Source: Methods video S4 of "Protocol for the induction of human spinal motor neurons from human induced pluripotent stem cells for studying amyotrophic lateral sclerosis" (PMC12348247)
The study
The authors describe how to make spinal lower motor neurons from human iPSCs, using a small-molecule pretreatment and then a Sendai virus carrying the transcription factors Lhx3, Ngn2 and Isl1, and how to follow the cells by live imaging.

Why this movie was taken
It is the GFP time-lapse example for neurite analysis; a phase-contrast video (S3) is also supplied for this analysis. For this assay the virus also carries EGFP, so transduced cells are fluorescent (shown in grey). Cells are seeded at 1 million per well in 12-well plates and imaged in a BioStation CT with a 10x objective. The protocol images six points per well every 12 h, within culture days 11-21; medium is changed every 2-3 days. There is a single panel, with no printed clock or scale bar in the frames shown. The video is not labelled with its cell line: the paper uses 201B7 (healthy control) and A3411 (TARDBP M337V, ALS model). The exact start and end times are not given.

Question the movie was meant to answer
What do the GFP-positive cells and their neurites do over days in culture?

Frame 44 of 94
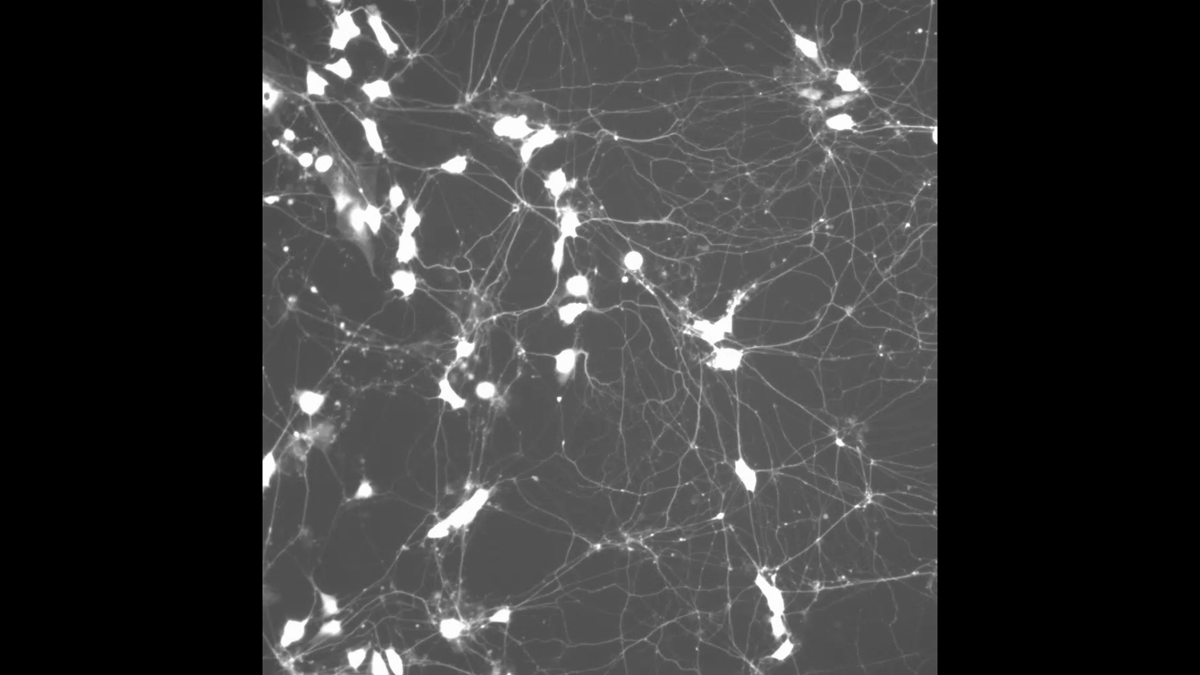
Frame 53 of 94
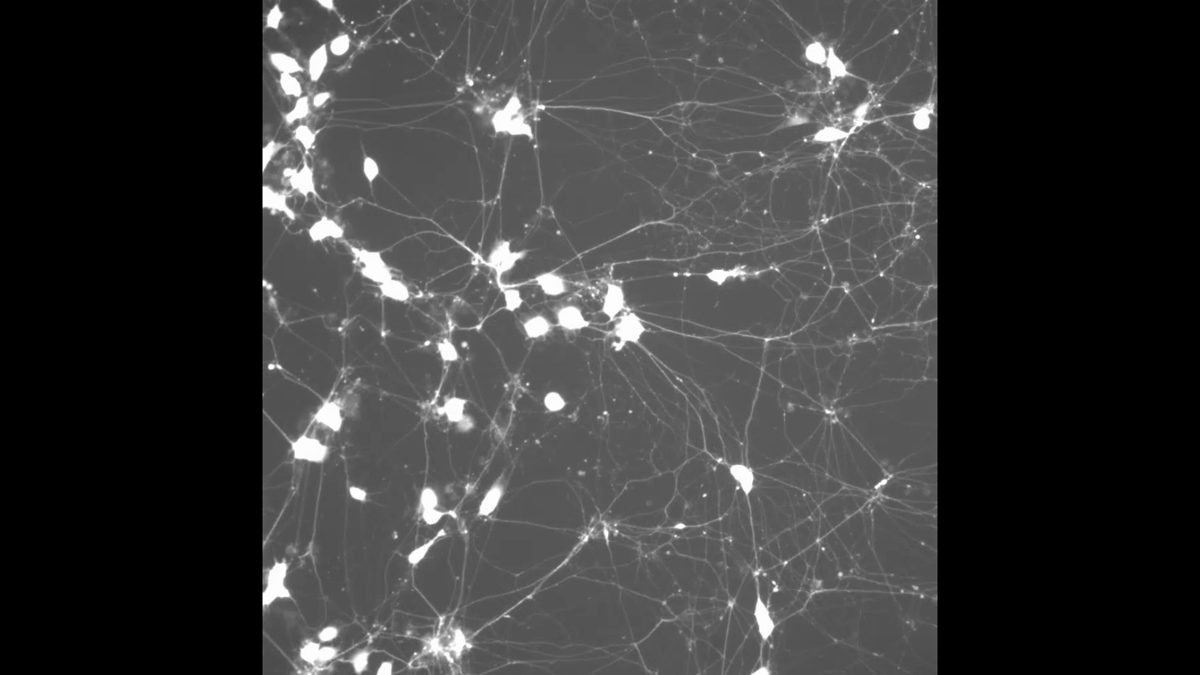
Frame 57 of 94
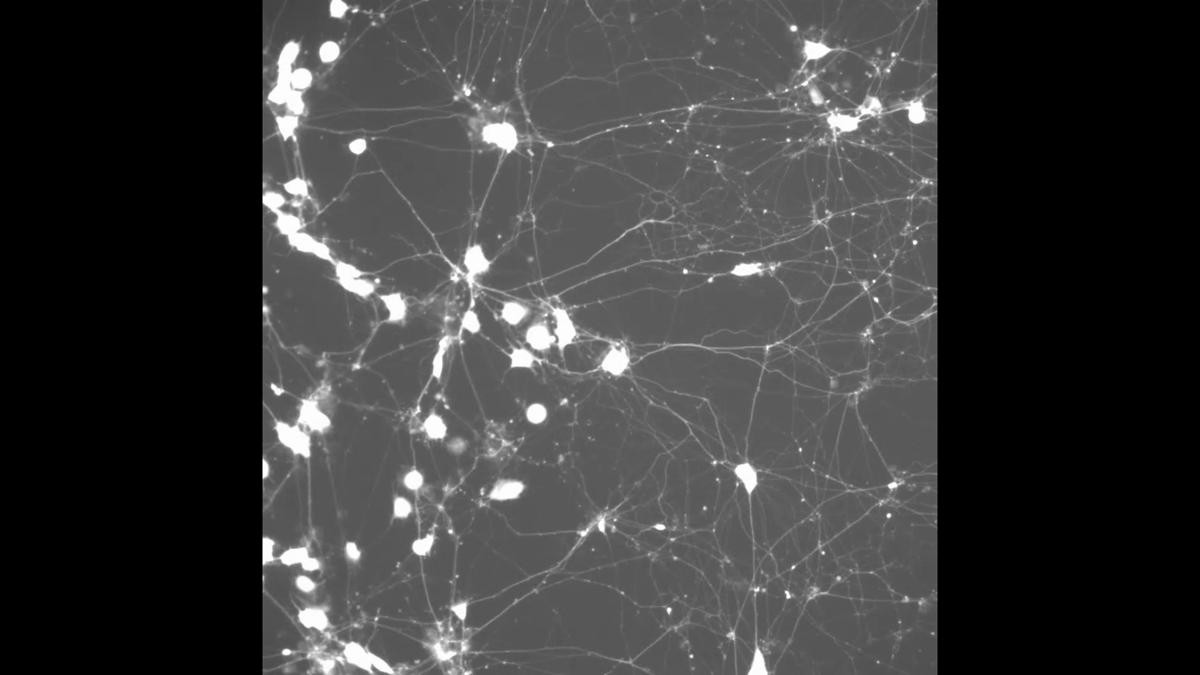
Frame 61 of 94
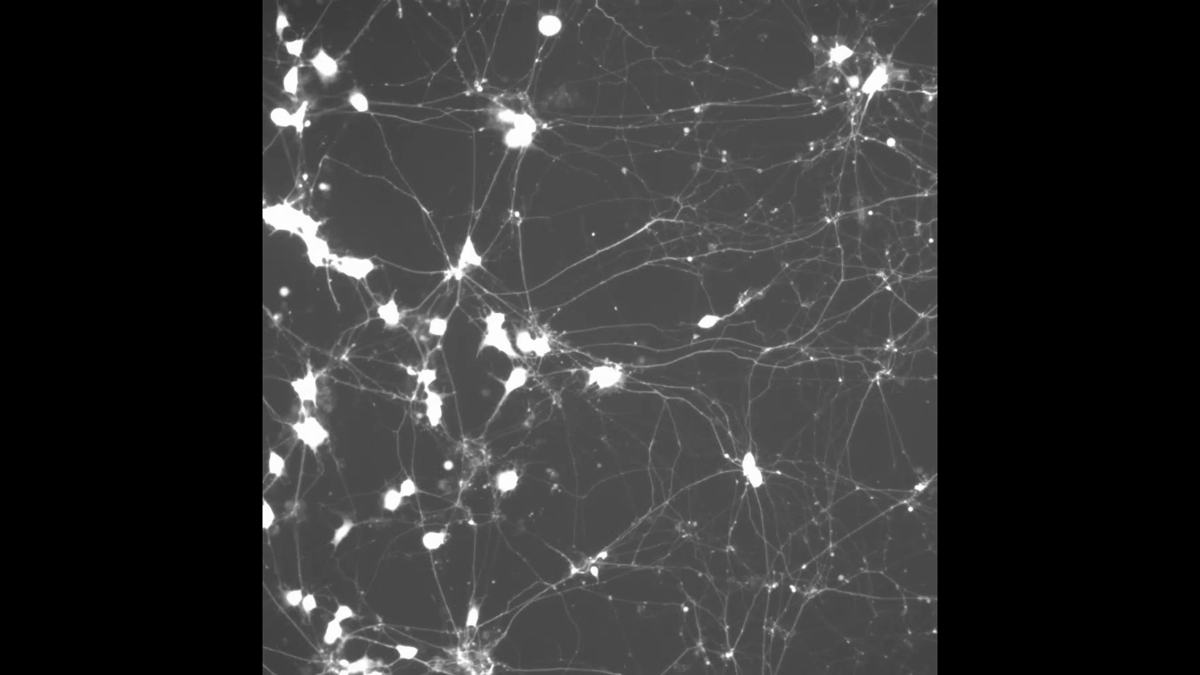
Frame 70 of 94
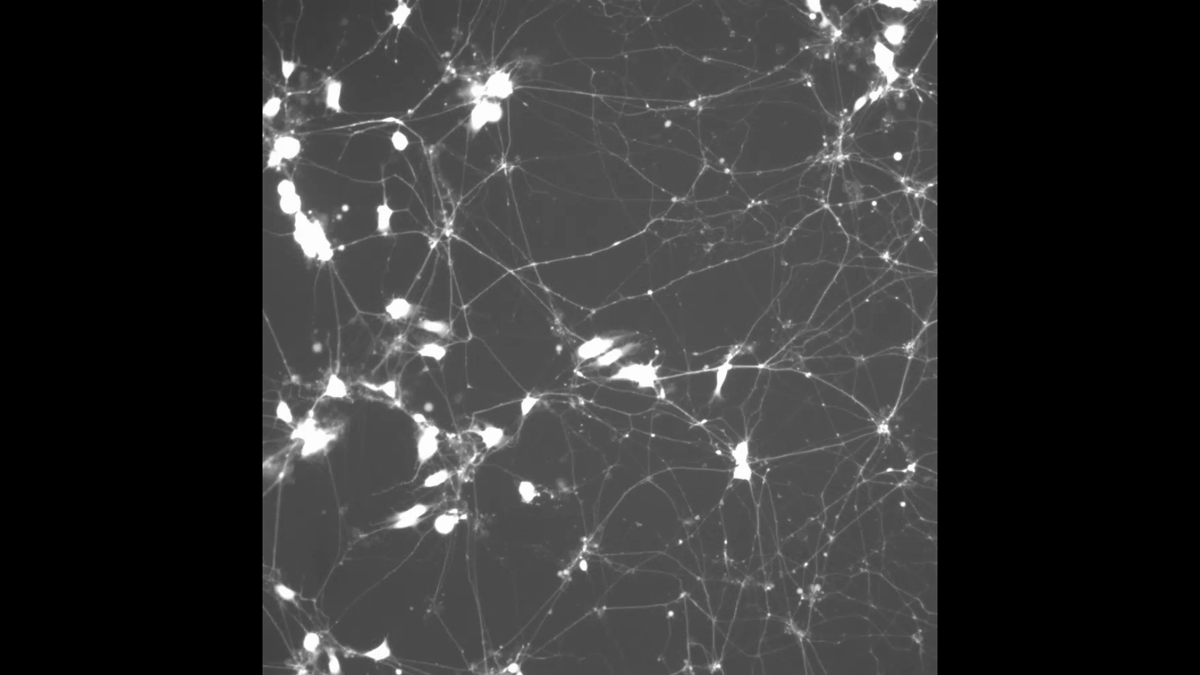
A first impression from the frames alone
The dense neurite mesh coarsens into larger polygons with fewer, thicker edges. The right half reaches a fine, dense mesh around frames 40-44, then shows larger open polygons, thick straight edges and speckled nodes by frames 83-91. The notes measure about 40% loss of labelled length. Zippering shortens total network length without removing axons, while pruning, degeneration and fading EGFP would also lower it. The movie cannot separate these, and a neurite-length assay could misread bundling as degeneration, which matters for comparing ALS and control lines.

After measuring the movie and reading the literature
Neuron mesh thins out; bundling not proven
In one field of human motor neurons, the mesh of glowing fibres loses about a third of its visible length after its peak and opens into larger gaps; the light left behind shows that fibres are not simply all bundled together, but cannot tell partial bundling from loss with brighter survivors.

The cause of this change cannot be settled from the file. There is one field, of unknown cell line, with 22 real time points 12 h apart, and no label independent of the virus. What follows separates what is seen from what is inferred.

Seen: the neurons build a fine web of EGFP-filled processes, and the web then opens. From its peak to the end, the right half loses 32% of length and 39% of junctions, and the typical distance to a fibre grows by 59%. Length falls in 16 of 18 tiles on the right and 16 of 18 on the left, where the loss is larger. So coarsening is real, and field-wide rather than confined to the right. The thicker edges are mostly an impression made by the disappearance of thin ones: median width does not grow. Straightening was not measured. Speckling does increase on the right (16 of 18 tiles) but not on the left (6 of 18).

The first reader rightly said that bundling and loss both shorten a skeleton, and proposed integrated light as the test. In the right half total fine light is unchanged, which looks like bundling. But light on lines falls to 0.73 while light in puncta nearly doubles, and light per clean line length rises only 1.19-fold, in 12 of 18 tiles. Simulations on three peak frames show that full bundling would give about 1.4-fold and leave line light intact, so bundling alone does not fit. Deletion alone gives 1.03-fold and loses total light, so it does not fit the right half either. Two mixtures fit about equally: half bundling with half beading, or deletion with beading and survivors 1.2-fold brighter with no bundling at all. Neither reproduces the full length loss. In the left half total light falls to 0.71, so net loss of labelled neurite, or of its label, dominates there. Uniform fading fails because bright-edge length increases.

The phase movie of the same field could not decide: its late ridges include much debris. The two survival movies are too sparse. Single merging events cannot be followed.

The source paper plots a rise and fall of this size in Figure 4E, and its parent study compares maximum length over days 3-13 and notes growing debris. Network coarsening with falling length and vertices is known from mouse olfactory axons, where zippering was watched directly. This is a new case of a known kind. The modest practical point is that the falling limb of this curve mixes processes; the ALS comparison rests mainly on maximum length, so it is little affected.

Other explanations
1) Zippering alone, no axon loss: about 0.1. For: right-half total conserved (0.99), brighter edges. Against: full-bundling simulations keep line signal at 0.97-1.02 and give 1.39-1.44 per length (3/3 frames); real 0.73 and 1.19; left half loses 29% of total; width does not grow.
2) Partial bundling as a major (one third or more) contributor: about 0.3, overlapping the best account. For: 1.19x per length, 12/18 tiles. Against: 1.2x survivor brightening does the same without bundling; 6/18 right and 8/18 left tiles show no rise.
3) Loss with beading and brightening survivors, no bundling: about 0.3, also inside the best account. For: simulated total 1.01-1.02 and 1.16-1.18 per length match; debris grows in this assay. Against: left puncta do not rise.
4) Uniform EGFP fading or bleaching as sole cause: under 0.05. Fading frame 40 to 0.65 cuts bright-edge length from 10.3 to 3.0; really it rises to 16.7. Death or fading of some labelled cells remains possible: EGFP-bright soma area in the left half falls 0.067 to 0.034.
5) Scaling, focus, repeated frames: under 0.05. Background steps down at four time steps, possibly medium changes (inferred); length moves smoothly across them.

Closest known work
Nearest: PMC5478281 (eLife 2017; opened in passages). Mouse olfactory axon networks become less dense with thicker bundles by shaft zippering; total length and vertices fall, length by 20 +/- 16% in 178-295 min; network later retracts and collapses at 3-5 d. Same: falling length and junctions, larger gaps. Differs: merging seen directly, hours, mouse explants.
PMC11784480 (Setsu 2024, parent paper; opened in passages): same assay, every 12 h, days 3-13, compares maximum length, reports rising debris. Its figures were not viewed. No bundling analysis in the passages read.
PMC5363292 (Goto 2017; opened in passages): some HB9-EGFP cells disappear in time lapse; vector cytotoxicity or unchanged medium suggested.
PMC3904852, PMC6783273 (abstract openings only): cultured neurons form clustered networks.
What is left as new: only the split of the fall in this EGFP assay into line and puncta signal, in one field.

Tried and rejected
Phase-ridge length as a virus-independent label: flat or rising, with a falling EGFP-carrying fraction, which looked like label loss; overlay showed many late ridges, mainly lower left, are debris texture, so dropped. Straightness: uninformative. Earlier tile ratio 0.99 per length used mismatched masks; matched value is 1.19. Conserved right-half total as proof of bundling: rejected, puncta supply much of it and beading simulations also conserve it. My first estimate that bundling supplies 'about half' of the right-half loss: withdrawn, since 1.2x brightening mimics it. Following single zippers: impossible at 12 h. A check returned no output and was rerun as a check.

